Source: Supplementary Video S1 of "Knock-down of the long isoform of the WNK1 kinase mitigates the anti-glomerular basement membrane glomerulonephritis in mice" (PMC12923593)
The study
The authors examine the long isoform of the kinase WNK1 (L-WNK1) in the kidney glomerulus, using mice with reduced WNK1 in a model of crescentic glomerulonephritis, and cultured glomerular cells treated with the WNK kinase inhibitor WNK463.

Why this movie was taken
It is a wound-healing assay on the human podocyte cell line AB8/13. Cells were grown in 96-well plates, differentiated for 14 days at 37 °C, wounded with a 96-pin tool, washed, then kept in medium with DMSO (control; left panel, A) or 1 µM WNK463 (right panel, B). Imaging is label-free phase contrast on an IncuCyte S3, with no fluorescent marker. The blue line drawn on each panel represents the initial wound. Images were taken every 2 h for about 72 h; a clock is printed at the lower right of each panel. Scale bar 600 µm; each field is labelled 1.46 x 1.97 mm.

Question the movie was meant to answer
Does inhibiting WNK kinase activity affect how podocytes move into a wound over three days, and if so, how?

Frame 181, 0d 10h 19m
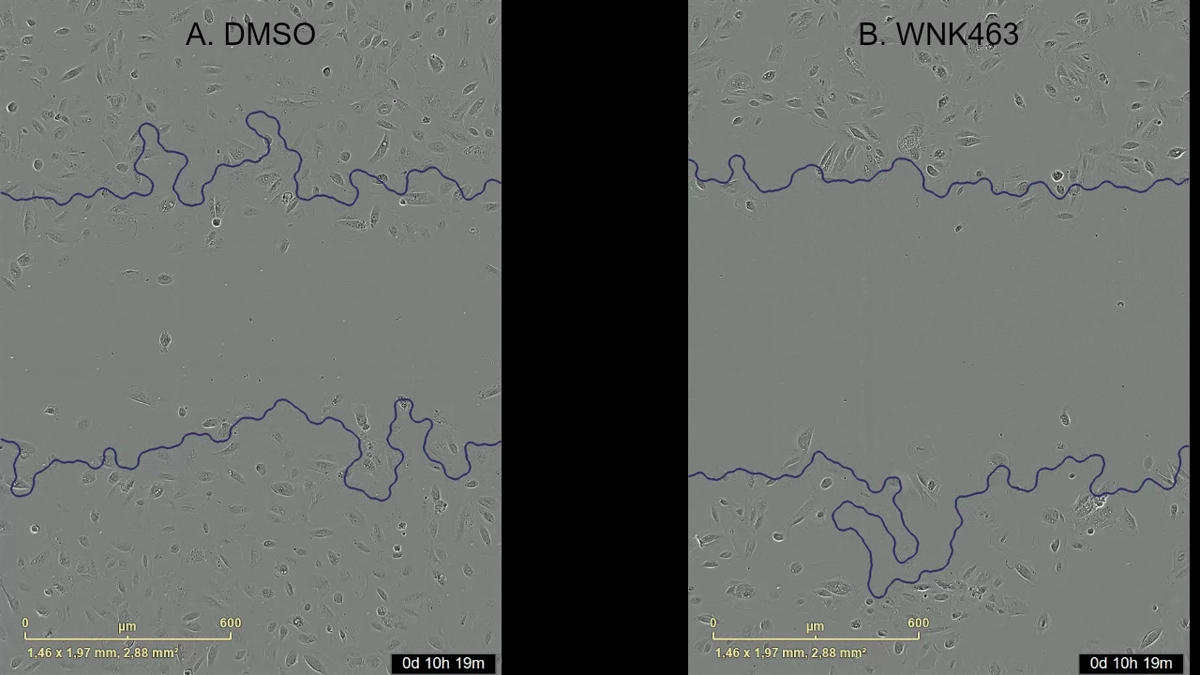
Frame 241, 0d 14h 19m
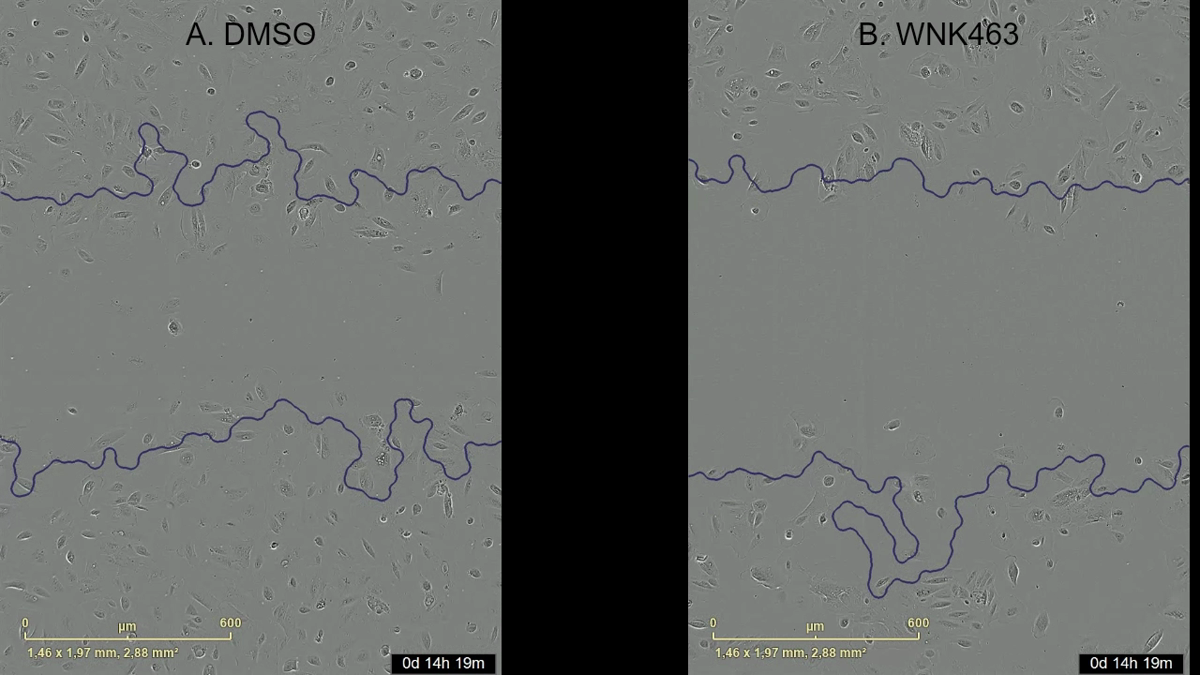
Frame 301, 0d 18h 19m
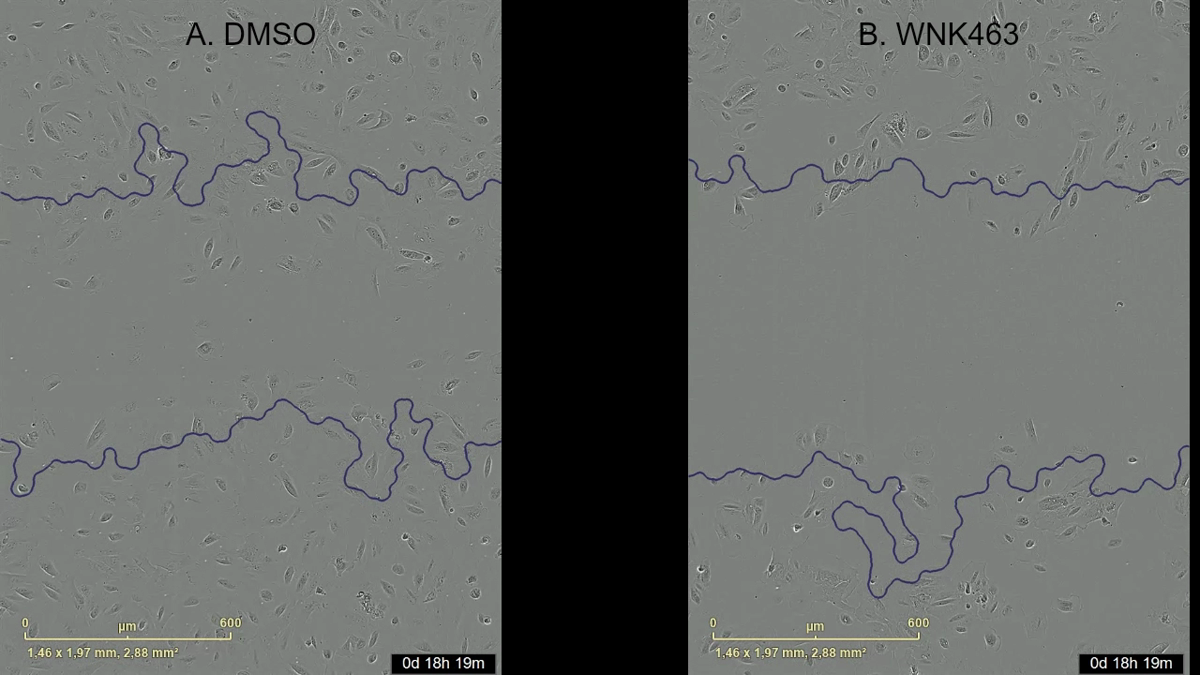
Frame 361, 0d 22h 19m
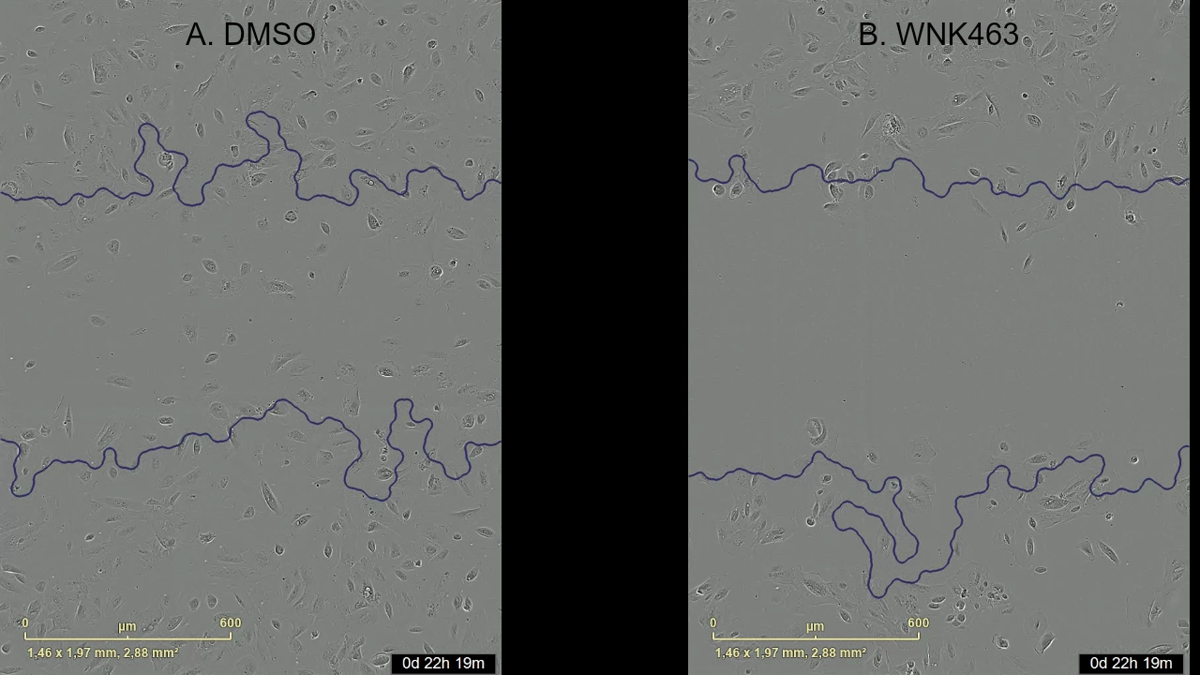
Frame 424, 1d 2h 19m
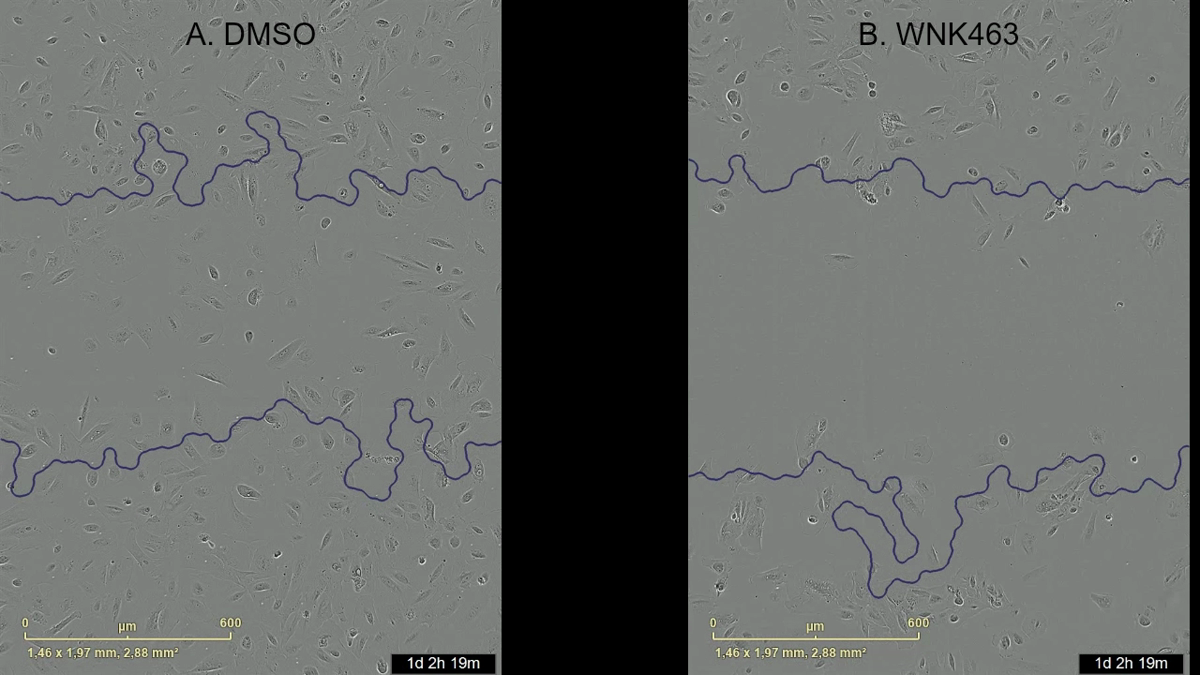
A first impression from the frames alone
WNK-inhibited podocytes split into parked cells and a few fast crawlers. Frames: a thin spindle just inside the upper line stays within about 15 µm from about 16 to 72 h, and several cells past the lower line keep their places for 20 h or more. In the same dish a few invaders crawl at 30-50 µm/h, as fast as controls, and one reaches almost 400 µm in by 32 h. About 60% of treated cells have a cell within 25 µm of their place two hours later, against about 30% of controls. Knowledge: WNK1 activity has been linked to lamellipodia, myosin II and focal adhesions in podocytes. Inference: inhibition may lower the chance of switching into a motile state more than it lowers crawling speed. A parked cell that stays elongated suggests adhesions or a rear that do not release. A uniformly slowed population with a broad speed distribution is the main alternative.

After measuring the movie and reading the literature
Some WNK-blocked podocytes stay parked for a day
In one well treated with a WNK-blocking drug, 13 clearly followable kidney podocytes stayed on one spot for about 20 hours or more while a few others crawled as fast as untreated cells; three of the 13 clearly moved off or apparently divided, and the speeds form a broad continuum rather than two kinds of cell.

Human podocytes were wounded and filmed every 2 h for three days with or without the WNK inhibitor WNK463. The first reader saw treated cells split into parked cells and fast crawlers. Both behaviours exist in the treated well; the split is not supported, and its cause cannot be tested here.

Parked cells: an automatic search listed 30 long dwellers with drug and 5 without. Checked by eye, 13 of the 30 are clear single cells; the rest are debris, drawn line, duplicates, a dead-looking body, or cells lost in crowds. None of the 5 controls is clear. Control crowding makes that comparison imperfect. The reader's spindle is genuine and sits still from about 20-26 h to 72 h. Over 2 h, chance-corrected persistence within 25 µm is 50-60% with drug and 32-35% without, a smaller contrast than claimed.

Crawlers: one cell moves mostly at 27-46 µm/h and lies about 370 µm in at 32 h, comparable to fast control cells.

Against two classes, one component is preferred for steps, 10-h windows and track means, with only 22 tracks, and mean persistence falls with lag much as slow wandering would. Against identical cells, between-cell variance is six times shuffled, p=0.0002. The best description is a slowed continuum with lasting differences between cells.

Fates temper any claim of reversibility. Of the 13, three clearly leave or give two moving cells, one may leave, five remain at or near the spot at 72 h, one shifts slightly, two round up in place and one is lost. At least three were alive.

Shape suggested a polarity defect: 7 of 13 are disc-like, and rounder cells are slower when cells are compared. But within the same treated cell roundness does not predict speed at any of five thresholds, whereas control cells show a trend, and roundness does not differ reliably between panels. A lost front is therefore a weak inference. Rear or adhesion failure is untested because adhesions are not visible.

The other movie cannot show parking; its bulk similarity rises with WNK463 alone but not with HB-EGF. The paper's Fig 6B shows only bulk closure, nearly flat with drug after about 20 h. Slowing of podocytes and slow, rounded T cells are known. What remains is a one-well description of day-long parking. The drug well is about half as dense, wells are single, and the DMSO field jumps 85 µm after its first image, misplacing its wound line.

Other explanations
1. Special reversible pause from failed symmetry breaking (lost front): about 20%. For: 7 of 13 parked cells disc-like; rounder cells are slower between cells, rho -0.49 to -0.95 at five thresholds, n=11-16, p=0.055 at one. Against: within the same treated cell roundness does NOT predict speed (rho +0.02 to -0.09, none significant), although it tends to in DMSO (-0.17 to -0.43; p<0.01 at two of five thresholds); roundness does not differ reliably between panels; 6 of 13 are not discs.
2. Lower chance of entering a motile state with normal speed (first reader): about 15%. For: fast steps remain. Against: no bimodality; only 3 of 22 tracks have both <4 and >12 µm/h 10-h windows. Switching rates not measured.
3. Rear or adhesion release failure: about 10%; fits the upper spindle. Adhesions are not visible; untested.
4. Identical, uniformly slowed cells: about 10%. For: unimodal steps and lag decay. Against: between-cell variance and long dwell.
5. Death or toxicity: explains some. For: 2 of 13 round up in place, one further granular body, detections fall 139 to about 103 in 8-10 h. Against: 3 of 13 leave or divide.
6. Well effect (density, wounding, seeding): cannot be excluded.
7. Debris or overlay: explains 5 of 30 WNK463 and 2 of 5 DMSO entries, not the named cells.
These overlap, so the probabilities are not exclusive.

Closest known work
Nearest: PMC10700356 (opened in passages). WNK1-deficient or WNK463-treated CD4+ T cells are slower, less polarised and rounder, dose-dependently. Same: slow and round under WNK loss. Different: T cells with chemokine; day-long parking not described in the passages read.
PMC7884762 (opened in passages): WNK463 (with FK506) or WNK1 siRNA reduces mouse podocyte wound closure and lamellipodia. Same cell type and inhibitor; endpoint bulk assay at 18-22 h.
PMC12892244 (opened in passages): inhibitor W11 slows podocyte closure over threefold; myosin II and focal adhesions implicated. Bulk rate.
PMC3936893 (search opening only): WNK1-OSR1-NKCC1 in glioma migration.
PMC2603592 (search opening only): migratory and stationary cells coexist, without WNK.
Left as new: a description of day-long parking beside normal-speed crawling in WNK463-treated podocytes, 13 cells in one well, with 3 clear exits. Bulk slowing and rounding are not new.

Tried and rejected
Two classes: not supported by mixture BIC. Polarity as the switch: my within-cell test came out against it in treated cells; I lowered it from 45% to 20%. Identical slowed cells: disfavoured. Drift as cause: rejected apart from the DMSO first-frame jump. Panel-wide rounding: not robust. Soma offset: weak (step rho 0.18 and 0.06); area inconsistent (0.04 and 0.19). Dense-sheet DMSO tracking: abandoned; chance-corrected persistence used instead. Earlier count of 30 long dwellers: reduced to 13 clear cells.

